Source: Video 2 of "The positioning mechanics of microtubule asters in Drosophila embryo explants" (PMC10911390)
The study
The authors deposit small droplets of cytosol (explants) from Drosophila embryos under oil and film how microtubule asters position themselves in them. The embryos are giant nuclei (gnu) mutants, in which mosaic-free cytosol carries centrosomes that keep duplicating without nuclear division, so asters can be studied without nuclei.

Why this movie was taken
It is part of the chemical perturbation experiments. Three explants, each with two asters, are shown side by side after pulse injection of buffer (left, control), 10 mM sodium azide, used to inhibit ATP consumption (middle), or 0.2 mM colchicine, which depolymerises microtubules (right). Injected solutions were diluted about 1:10 in the explant. RFP::β-Tubulin (microtubules) is magenta; Spd2::GFP (centrosomes) is green, and centrosomes look white where the colours overlap. The paper describes spheres in such explants as autofluorescent yolk. Maximum intensity Z-projections, 4 frames per min, clock in min:s, 00:00 to 19:45. Scale bar 10 µm.

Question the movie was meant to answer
How do the positions of the two asters, and the distance between them, behave over time under each treatment?

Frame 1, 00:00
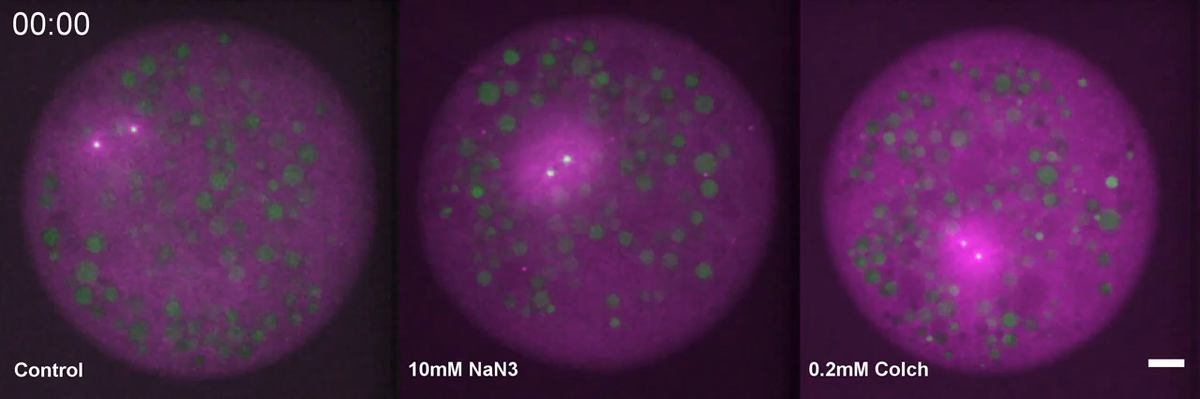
Each explant is a droplet of embryo cytosol holding two centrosomes, marked by Spd2::GFP, with the pericentriolar material that nucleates microtubules. The microtubules radiate outward with dynamic plus ends, forming an aster that can push or be pulled through the cytoplasm. In the syncytial fly embryo, asters help space the nuclei. Because gnu cytosol uncouples centrosome duplication from nuclear division, forces between two asters, and between aster and droplet boundary, can be studied without nuclei or spindles. Motors and crosslinkers acting where microtubules overlap are candidates for driving the asters apart. Azide asks whether movement needs ATP, and colchicine, which binds tubulin dimers and blocks assembly, asks whether it needs microtubules.

At this starting point all three pairs are close together and off-centre: roughly 11 µm apart in the control and 6 µm in the two drug-treated explants, within droplets nearly 100 µm wide. RFP::β-Tubulin is concentrated around every pair. Relative to each explant's own cytoplasm, the enrichment close to the centrosomes is about 2-fold in azide, 1.8-fold in colchicine and 1.5-fold in the control, so no loss of the asters is evident yet, although individual microtubules are unresolved and some of the haze may be unpolymerised tubulin. Autofluorescent yolk is sparse around the azide pair, probably because the asters exclude it. The unequal starting distances mean each pair must be judged against its own beginning.

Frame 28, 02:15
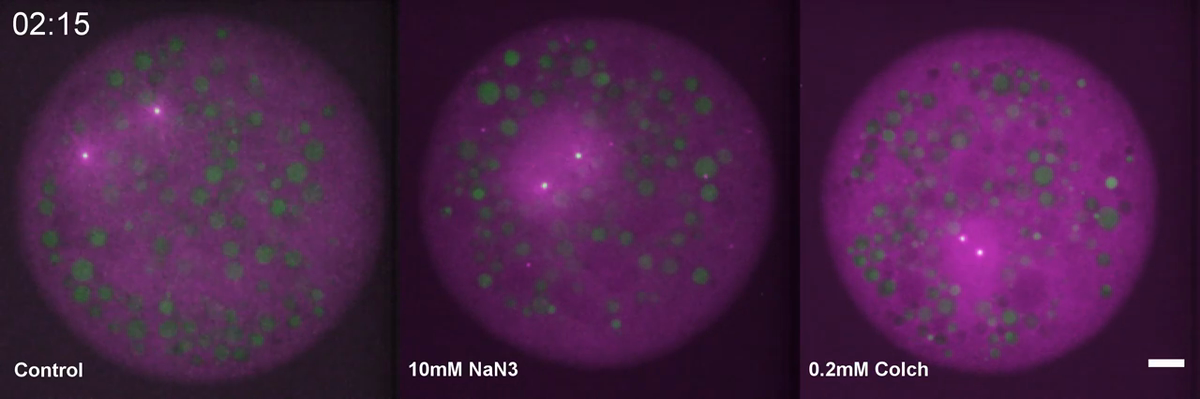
The control asters are actively repelling each other, while colchicine removes the structure that holds them apart. Control centrosomes separate steadily from about 11 to 23 µm, and the one nearer the droplet edge travels less, possibly because the boundary resists its aster. Yolk elsewhere in the droplet shifts by only 1–2 µm with no common direction, arguing against bulk flow as the cause. Granules close to the faster aster, though, move up to 3–4 µm, several of them the same way, as if pushed or dragged by it.

Azide has not stopped separation: its pair moves from about 6 to 12.5 µm, at roughly half the control speed. Residual ATP probably still supports motors and microtubule growth, although the different starting spacing also affects the comparison.

Under colchicine the pair first separates, reaching about 8 µm at 00:45–01:00, then draws back to about 6 µm. Almost all of the parting, and much of the return, is made by one centrosome, while its partner and the surrounding yolk hardly move. The concentrated RFP::β-Tubulin haze fades most in that early phase, consistent with microtubules depolymerising as the drug spreads, while Spd2::GFP centrosomes persist. The reversal suggests lost pushing, with recoil perhaps from elastic cytoplasm or shrinking residual microtubules; these frames cannot distinguish them.

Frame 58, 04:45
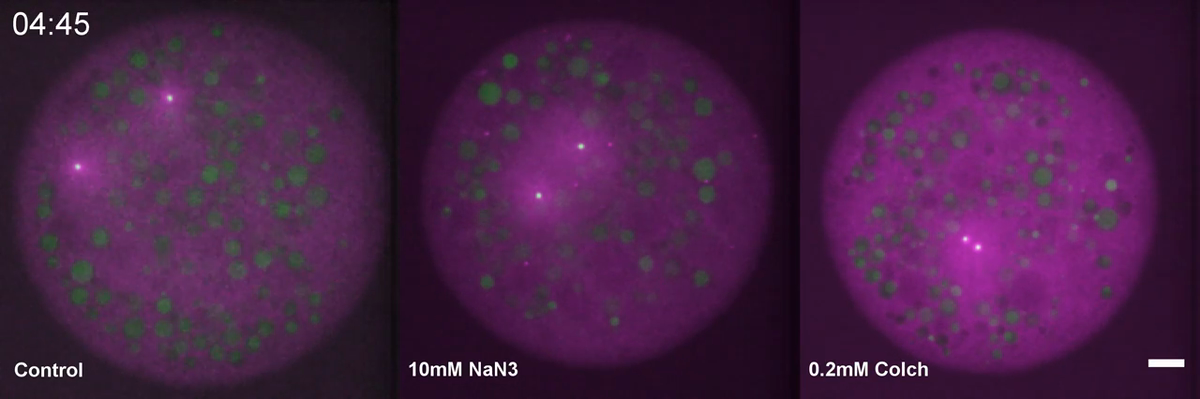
The control asters are still repelling each other, but the drive weakens as they separate. Their Spd2::GFP centrosomes go from about 23 to 32 µm apart, at about 3.4 µm/min compared with over 5 before. This fits a force that falls as fewer microtubules overlap, though rising boundary resistance could contribute. Both centrosomes move more along the nearby droplet edge than into it, as expected if the boundary also resists their asters.

Azide-treated asters also keep separating, from about 12 to 18 µm, with both centrosomes moving. The RFP::β-Tubulin cloud lengthens with them, so asters clearly persist and separation is slowed rather than blocked.

Under colchicine the centrosomes draw in gradually from about 6 to just over 4 µm, passing 5 µm between 03:15 and 03:30 and levelling off only after 04:30. One centrosome covers about twice the distance of the other, while nearby yolk stays put, so the two are approaching each other rather than drifting with the cytoplasm. They are now closer than at 00:00, so recoil to that starting spacing cannot be the whole explanation. A weak attraction through residual microtubules or another contractile network, probably unmasked as pushing is lost, is plausible, although the pair may already have been under strain at the start.

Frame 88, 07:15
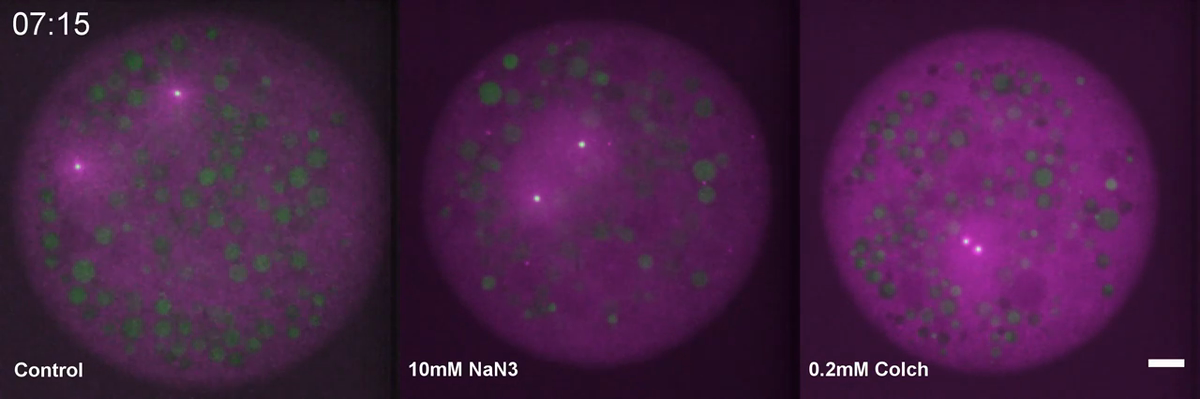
The control asters are coming into near balance. Their centrosomes move from about 32 to 34 µm apart by 06:00 and then hold that spacing, so their mutual repulsion is now too weak to part them further or is matched by resistance from the boundary. The holding distance is probably set by how far the microtubules reach. RFP::β-Tubulin still radiates from both centrosomes, so the slowdown does not reflect aster loss. The upper aster still creeps along the edge, about 2.5 µm in all. The one nearer the edge moves about 1 µm further away by 05:45, then slips back by the same amount, mostly along the edge toward its partner, so it ends where it began.

Azide-treated asters also slow, gaining only about 1.5 µm to reach roughly 19.5 µm, far short of the control. Lower ATP may limit motor force or aster reach, though the different starting spacing and droplet position still matter.

The colchicine pair stays about 4 µm apart. Whatever drew it together is spent or balanced, and its remaining tubulin haze generates no net separation.

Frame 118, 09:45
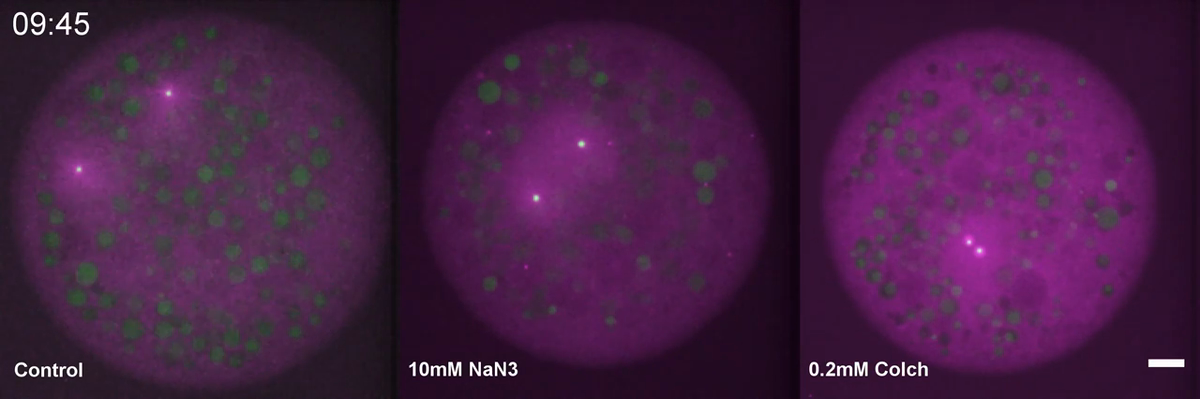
The control asters no longer just hold their spacing: they settle back slightly, from about 34 to just under 33 µm. Nearly all of this comes from the upper aster, which reverses its earlier creep and moves about 2 µm toward its partner after 08:00, while the partner stays put. Fine RFP::β-Tubulin rays still surround both centrosomes, so repulsion has not ended through loss of microtubules. More likely, the pair is fluctuating around a shallow force balance. Some neighbouring yolk moves the same way, so local cytoplasmic movement may contribute to the shift.

The azide pair is now stationary at about 19.5 µm, its surrounding tubulin cloud intact. Its slowing has become a real plateau, well short of the control, consistent with low ATP limiting force or aster reach, though its closer start still complicates the comparison.

Under colchicine, the centrosomes remain about 4 µm apart, with a slight drift and turn of the pair but no renewed separation. Spd2::GFP persists, so intact centrosomes alone do not generate repulsion.

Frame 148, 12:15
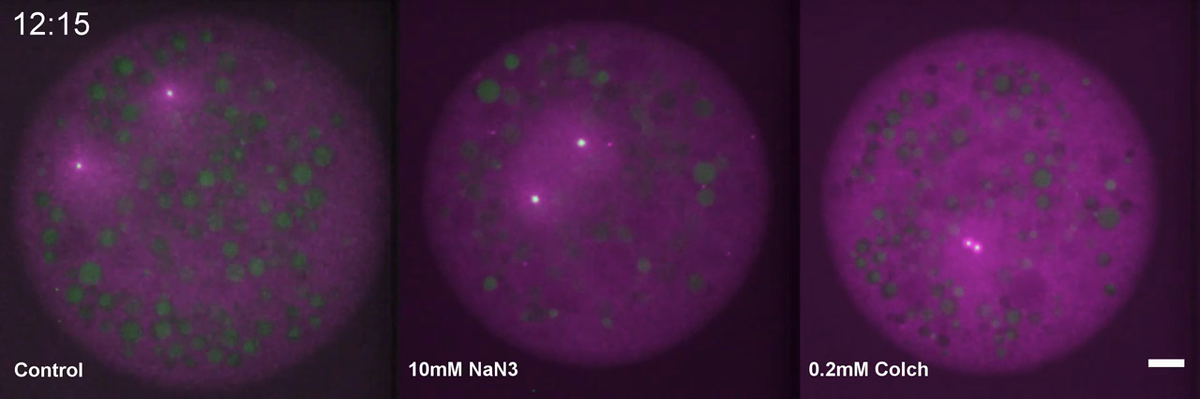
The colchicine pair is drawing together again. Its centrosomes close from just under 4 to about 2.6 µm, nearly all between 10:30 and 11:30, as the pair turns by about 15°. Most of the approach is made by one centrosome, about 1 µm, while nearby yolk barely moves, so bulk flow is not carrying it. The attraction suggested at 07:15 to be spent or balanced therefore still acts at times. With repulsion lost, a few residual microtubules, a contractile network or relaxing cytoplasm could pull or let them together. Tilting of the pair along the viewing axis would also shorten the spacing in a Z-projection. A faint RFP::β-Tubulin halo remains, so complete microtubule loss cannot be assumed.

The control asters hold at about 32 µm, with microtubule-rich halos intact. The earlier inward step of the upper aster has not continued, which supports fluctuation around a balance rather than a growing attraction. Late on, the aster nearer the edge shifts by only about 1 µm along it.

The azide pair creeps from about 19.5 to just over 20 µm, each centrosome stepping slightly outward, so its asters remain weakly repelling at the shorter plateau rather than collapsing as under colchicine. Their Spd2::GFP foci are growing brighter, while the control's are not.

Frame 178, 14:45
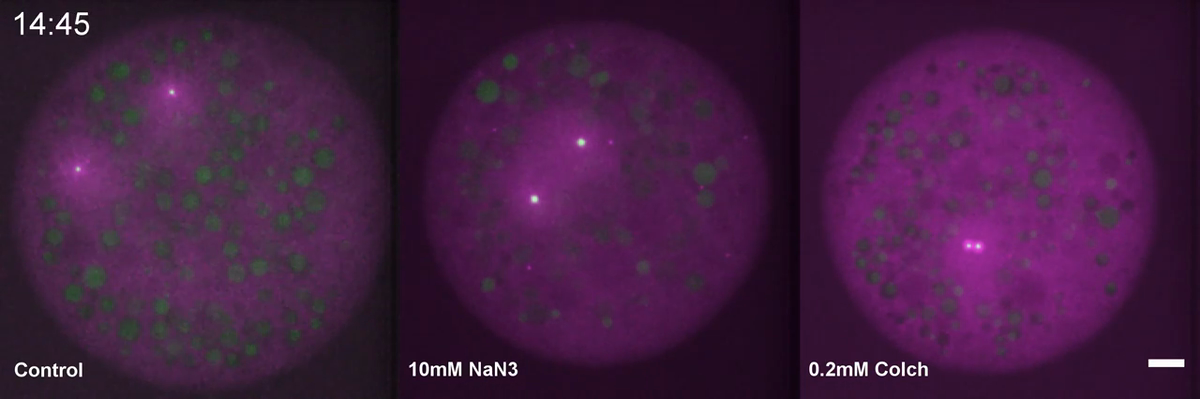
The control asters are still working against each other within a shallow force balance. Their centrosomes part slightly again, from about 32 to 33.5 µm, mostly after 13:45, recovering much of the earlier inward settling. The aster nearer the edge contributes most, moving about 1 µm along the boundary away from its partner. Fine RFP::β-Tubulin rays persist around both, so residual repulsion probably restores the spacing. Uneven small shifts of nearby yolk mean local cytoplasmic movement could also contribute.

The azide pair remains at about 20.5 µm with its tubulin cloud intact, so its plateau has now lasted several minutes.

Under colchicine, the closing seen before 12:15 has stopped. The centrosomes sit at their closest, about 2.4–2.6 µm, while the pair turns by roughly 20–25°. This weakens the idea of steady attraction. The turning is probably passive, from cytoplasmic movement or thermal drift, as expected if no large asters resist rotation, although the movie does not identify its cause.

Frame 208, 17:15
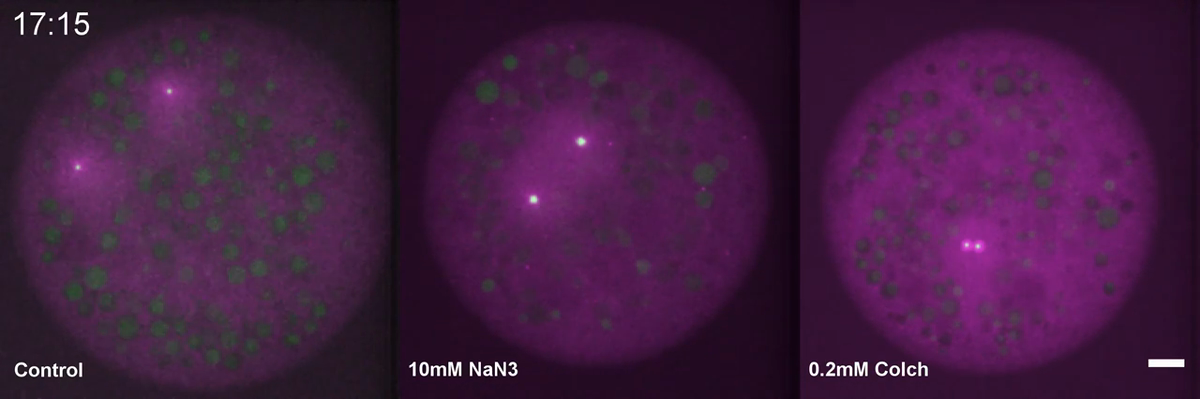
The control and azide pairs are now in near-steady states, but the colchicine centrosomes have begun to move slowly apart again. Their spacing grows from about 2.6 to 3.1 µm with only a slight turn. The earlier closing therefore was not a one-way collapse, which further weakens the case for sustained attraction. Weak pushing from residual microtubules or a slow change in tilt along the viewing axis could widen the projected spacing. Tubulin stays concentrated in a compact rim around each centrosome, but is evidently too limited to drive wide separation.

The control centrosomes fluctuate by about 1 µm around 33–34 µm, with no net trend. The slight parting noted at 14:45 has not continued, so it was probably part of this jitter rather than a restoring push. RFP::β-Tubulin still surrounds both control centrosomes, so asters remain while their forces roughly cancel.

The azide pair creeps by less than half a micrometre, to about 20.8 µm, with almost no jitter and its tubulin cloud intact. Low ATP may damp motor and cytoplasmic activity, leaving the asters nearly frozen rather than in an active balance; slowed microtubule turnover could do the same, and the movie cannot separate these. Their Spd2::GFP foci still gain in size and brightness, so the pericentriolar material is not frozen.

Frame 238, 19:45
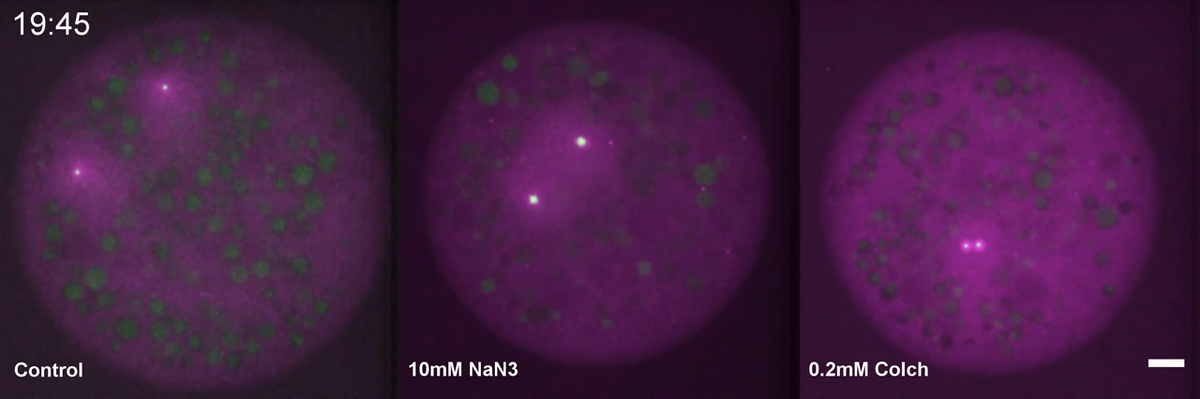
The movie ends with the control and azide pairs near their plateaus. The control asters remain the most active. Their centrosomes stay about 33–34 µm apart, gaining at most 1 µm late on, while each shifts by about 1.5 µm and the axis joining them turns by about 4°. Nearby yolk granules move by up to 2.5 µm, but in mixed directions. Local stirring could therefore nudge each aster, while no shared flow carries the pair.

The azide pair stays fixed near 21 µm with its tubulin cloud intact. The colchicine centrosomes keep easing apart, from about 3.1 to 3.5 µm, with Spd2::GFP retained. This is still below their starting distance, and tilt could contribute to the change. Yolk moves about half as much in either as in the control, so the control's restlessness probably needs both ATP and microtubules.

Overall, separation from 11 to 34 µm in buffer, 6 to 21 µm in azide, and net closure in colchicine supports microtubule-dependent repulsion, slowed but not abolished by azide. With one explant per treatment and unequal starts, residual ATP and the force-generating molecules remain inferred.

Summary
Two centrosomes in embryo cytosol organise microtubule asters, whose interaction pushes them apart until repulsion fades or is balanced by resistance from cytoplasm and boundary. In the control, the Spd2::GFP centrosomes separate from about 11 to 32 µm by 04:45, plateau near 34 µm by 06:00, then fluctuate between about 32 and 34.5 µm while tubulin rays persist. With azide, separation goes from about 6 to 18 µm by 04:45, then slows, creeping from 19.5 µm at 09:45 to 21 µm at 19:45 with almost no fluctuation. With colchicine, the pair parts briefly, to about 8 µm by 01:00, as the tubulin haze fades, then closes to about 4 µm by 04:45 and 2.4–2.6 µm between 11:30 and 14:45, before easing apart to 3.5 µm at the end. Repulsion thus depends on colchicine-sensitive microtubules. Persistence in azide could reflect residual ATP, or microtubule growth, which uses GTP rather than ATP.

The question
Control asters separate quickly, then hold about 33–34 µm apart, close to one edge. Azide-treated asters separate more slowly and level off near 21 µm. Colchicine-treated centrosomes part briefly, then end closer than they began. Frames 00:00 and 04:45 show the divergence; 09:45 to 19:45 show the plateaus and the small late reopening in colchicine. The movie answers clearly for these three explants, but only partly for treatment effects: there is one explant each, with unequal starting spacings and positions. Compared at similar spacing, azide asters moving from 12 to 18 µm averaged about 2.3 µm/min, against over 5 µm/min for the control from 11 to 23 µm. In the study's Video 1, an aster pair with no drug treatment described starts under 4 µm apart, also covers 12 to 18 µm at over 5 µm/min and levels off at 26–28 µm, so starting spacing alone probably does not explain the slowing or the shorter plateau in azide. That pair took about as long as the azide pair to go from 6 to 12 µm (1.75 against a little over 2 min), so the difference is smaller when the asters are close.

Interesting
1. Spd2::GFP foci in azide nearly double in signal and widen by about half between 06:00 and 19:45, after dimming in the first 2 min, while the control foci fade by about a quarter and the colchicine foci change little. Spd-2 phosphorylation at fly centrosomes lets it recruit Polo and expand the scaffold (PMC6733597). Low ATP may slow loss of Spd2 from the centrosome, or change its phosphorylation. Confidence is high for the increase in this explant, but low for its cause, since there is one explant and focus could contribute. Test with calibrated intensities and FRAP, with and without azide.

2. Colchicine-treated centrosomes close below their starting distance, turn between 09:45 and 14:45, then slowly part again by about 1 µm, while tubulin stays concentrated in a compact rim at the foci. A weak residual attraction, or a tether, could act once repulsion is lost, and residual microtubules could later push weakly. The projected closure and reopening are clear; their cause is not, and tilt could contribute. Measure distances in 3D, then inhibit dynein or actomyosin in colchicine.

3. No centrosome visibly duplicates in any explant over almost 20 minutes, although gnu cytosol supports duplication. The cycle may be slow or stalled, even without drug. Confidence is moderate, because newly split pairs may be unresolved. Film for longer, with a centriole marker and a Cdk1 activity sensor.

